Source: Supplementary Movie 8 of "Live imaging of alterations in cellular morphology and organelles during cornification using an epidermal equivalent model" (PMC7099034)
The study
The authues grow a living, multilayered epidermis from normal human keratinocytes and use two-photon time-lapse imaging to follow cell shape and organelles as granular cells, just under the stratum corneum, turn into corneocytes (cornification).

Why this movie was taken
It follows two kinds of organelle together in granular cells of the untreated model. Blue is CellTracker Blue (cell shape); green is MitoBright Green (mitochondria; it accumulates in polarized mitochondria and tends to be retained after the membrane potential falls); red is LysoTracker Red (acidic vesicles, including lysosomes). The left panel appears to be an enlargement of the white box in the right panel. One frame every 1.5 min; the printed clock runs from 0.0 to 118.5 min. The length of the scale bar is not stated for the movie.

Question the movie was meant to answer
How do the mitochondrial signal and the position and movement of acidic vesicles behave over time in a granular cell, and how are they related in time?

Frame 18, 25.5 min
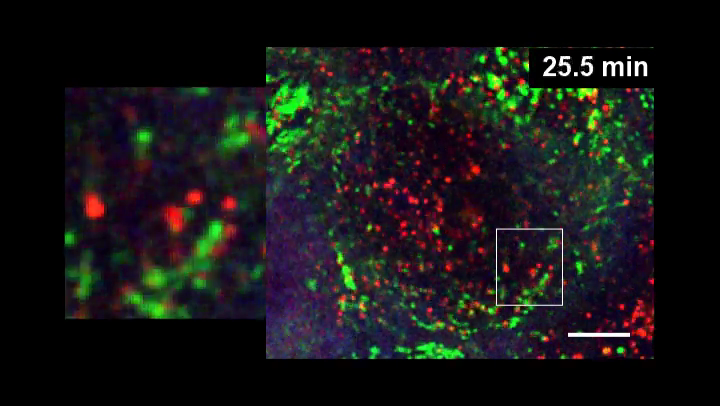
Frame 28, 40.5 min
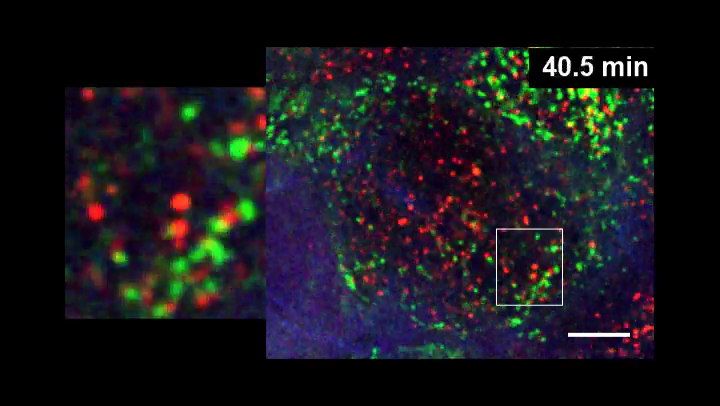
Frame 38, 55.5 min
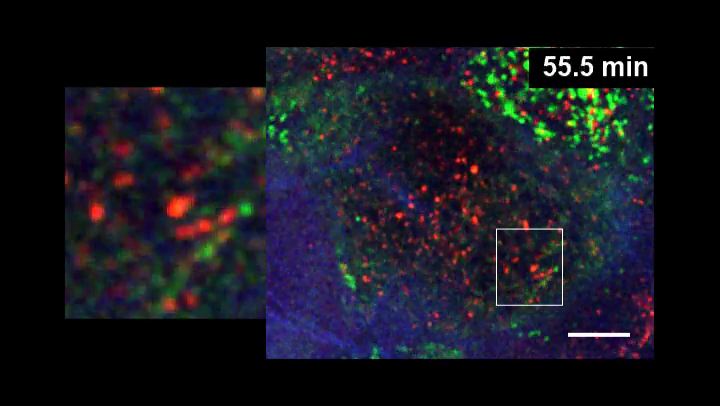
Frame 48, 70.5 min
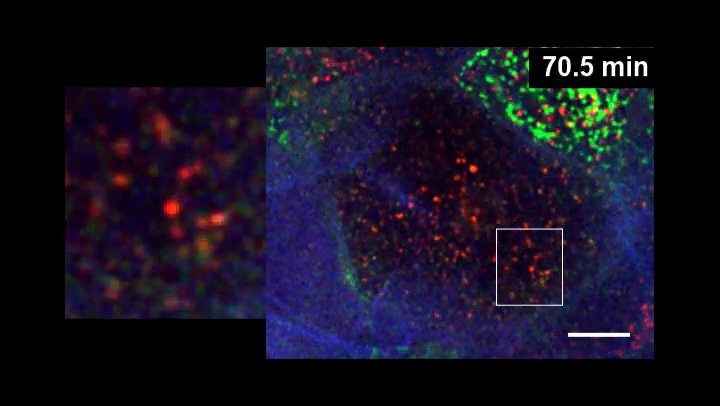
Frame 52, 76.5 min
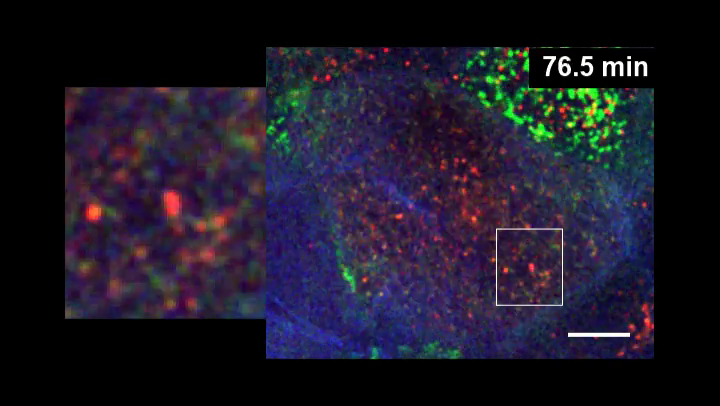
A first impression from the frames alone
Vesicles already hold their final arrangement in the last frame with bright mitochondria, so arrest may begin no later than MitoBright loss. Frames: at 54.0 min (frame 37) discrete mitochondria are still bright. The left vesicle, the bright central pair, the oblique row and the two upper-left spots already sit almost where they remain at 55.5, 57, 60 and 63 min. MitoBright drops between 54.0 and 55.5 min. Inference: vesicles that stopped late in that interval should have moved away from their 54.0 min positions, so the arrest probably fell around or very soon after 54.0 min. That leaves little time for mitochondrial failure to deplete ATP and then stop motors. An upstream trigger of both events, such as calcium, or abrupt cytoplasmic stiffening, becomes more attractive. Knowledge: a calcium rise before cornification is described in mouse granular cells [PMC5919969]. This sharpens the notes' reading that the two events cannot be ordered.

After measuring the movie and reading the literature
Vesicle freeze and mitochondrial fading cannot be ordered
In the one skin cell filmed, most acidic vesicles were already near their final places in the last image with bright mitochondria, but a good part of the movement was still to come, so which of the two events came first cannot be told from images 90 seconds apart.

The order of the two events cannot be tested at this frame rate, and the deciding experiment, seconds-scale imaging with TMRM, calcium, pH and ATP reporters, could not be run.

A granular keratinocyte about to become a corneocyte loses its mitochondrial signal and stops moving its acidic vesicles. The first reader saw that in the last frame with bright mitochondria (54.0 min) the vesicles already sit where they stay, and proposed that arrest began no later than the mitochondrial loss.

In this one cell, the approach to the final arrangement is real. Of 132 vesicles in the final map, 52% are matched at 52.5 min, 83% at 54.0 and 96% at 55.5; chance is 4%. The neighbour shows no such step. Of 52 mitochondria chosen beforehand, 13% dim at 54.0 min, no more than usual, and 62% at 55.5.

But the arrangement is not yet final. Matching single frames, only 104 of 162 vesicles keep their place from 54.0 to 55.5 min (64%), between 51% before and 87% once arrested. Away from mitochondria the share is 68%, then 95%. In the enlarged region, resemblance to the final picture was already 0.72 at 52.5 min, so the chosen vesicles flatter the claim. Converted to time, the remaining motion is 0.07-0.5 min by correlation and 0.75-0.96 min by matching; both assume a sharp stop. The paper's Figs 2f and 4e suggest slowing beforehand, though here the neighbour's correlation rose too.

The mitochondrial drop may lie anywhere in the same 90 s. MitoBright can also lag: it is dim by 5 min after inhibitors, with no earlier time point. The argument that ATP had no time to fall is therefore not available.

Two other movies have a mitochondrial dye, one cell each, and neither shows a clear lead: 44% then 84% across TMRE loss; 23%, 54%, 69% across the MitoTracker fall, the latter from 13 spots. They follow autophagosomes, so for acidic vesicles this is one cell only.

The source paper states the coincidence, plots the intermediate value at 54 min, draws both in one step and infers a shared cause below calcium. Yeast organelles freeze on energy loss or acidification, whereas mild respiratory block leaves fibroblast lysosomes moving; neither mechanism was tested here.

Verdict: observation partly confirmed, ordering not supported, coincidence already published.

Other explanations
(a) Vesicles arrest before depolarization, from an upstream trigger. For: 83% of 132 near final positions with full MitoBright. Against: 64% against an 87% ceiling by single-frame matching; no clear lead in 0 of 2 other cells. Probability 0.15; compatible with the best explanation.
(b) Depolarization first, MitoBright lags. For: the authors say MBG tends to be retained; green keeps fading over frames 38-41. Against: Supplementary Fig. 7 shows MBG already dim and diffuse 5 min after inhibitors, so a lag is less than 5 min, with no earlier time point; TMRE loss also shares one 2-min interval with autophagosome arrest. Probability 0.25.
(c) Gradual slowing over minutes, no sharp stop. For: correlation 0.61 to 0.71 before the event; Fig. 4e rises from 48 min; Fig. 2f climbs over roughly 125-155 min, as does movie 5. Against: the neighbour's correlation also rises (0.67 to 0.78), and the steps at 37 and 38 are larger than the drift. Probability 0.35 as a contributor; if true, the times in (7) are not valid.
(d) Drift, compression or bleed-through. Against: checks, and the authors' own plotted values agree. Probability 0.03.

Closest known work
Nearest: PMC7099034 (source, opened): same cell, same data, same coincidence, same common-upstream reading; what is left is only a sub-interval argument, which the pixels do not carry. PMC5919969 (opened, passages): mouse granular cells have a calcium rise of about 40 min before cornification; no vesicle motility in the passages read. PMC10744242 (review, opened, passages): about 60 min of high calcium, then abrupt acidification; no vesicle arrest in the passages read. PMC4850707 (opened, passages): energy depletion and acidification arrest organelles in yeast; other organism. PMC12857616 (opened, passages): low-dose antimycin arrests mitochondria while Rab5 endosomes and lysosomes are comparatively unaffected; neurons and fibroblasts.

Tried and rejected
Whole-field drift (0.5 px) and duplicate frames do not explain the step. No obvious travelling front in tile maps. My earlier estimate of 0.3-0.5 min residual motion, upper bound 0.7 min, rested on correlation alone; single-frame matching gives 0.75-0.96 min, so the bound was withdrawn. Mitochondria picked at frame 37 biased that frame upwards; repeated with those picked at frame 36. In a check the 72-px runs for movies 6 and 7 were box edges, not scale bars; the bars are 62-63 px, so scales match, and the wider radius used there (2.9 px) is looser than in the main movie; both radii are reported. Movie 11 siNC could not be used. Searches for vesicle arrest in cornification found only the source paper.

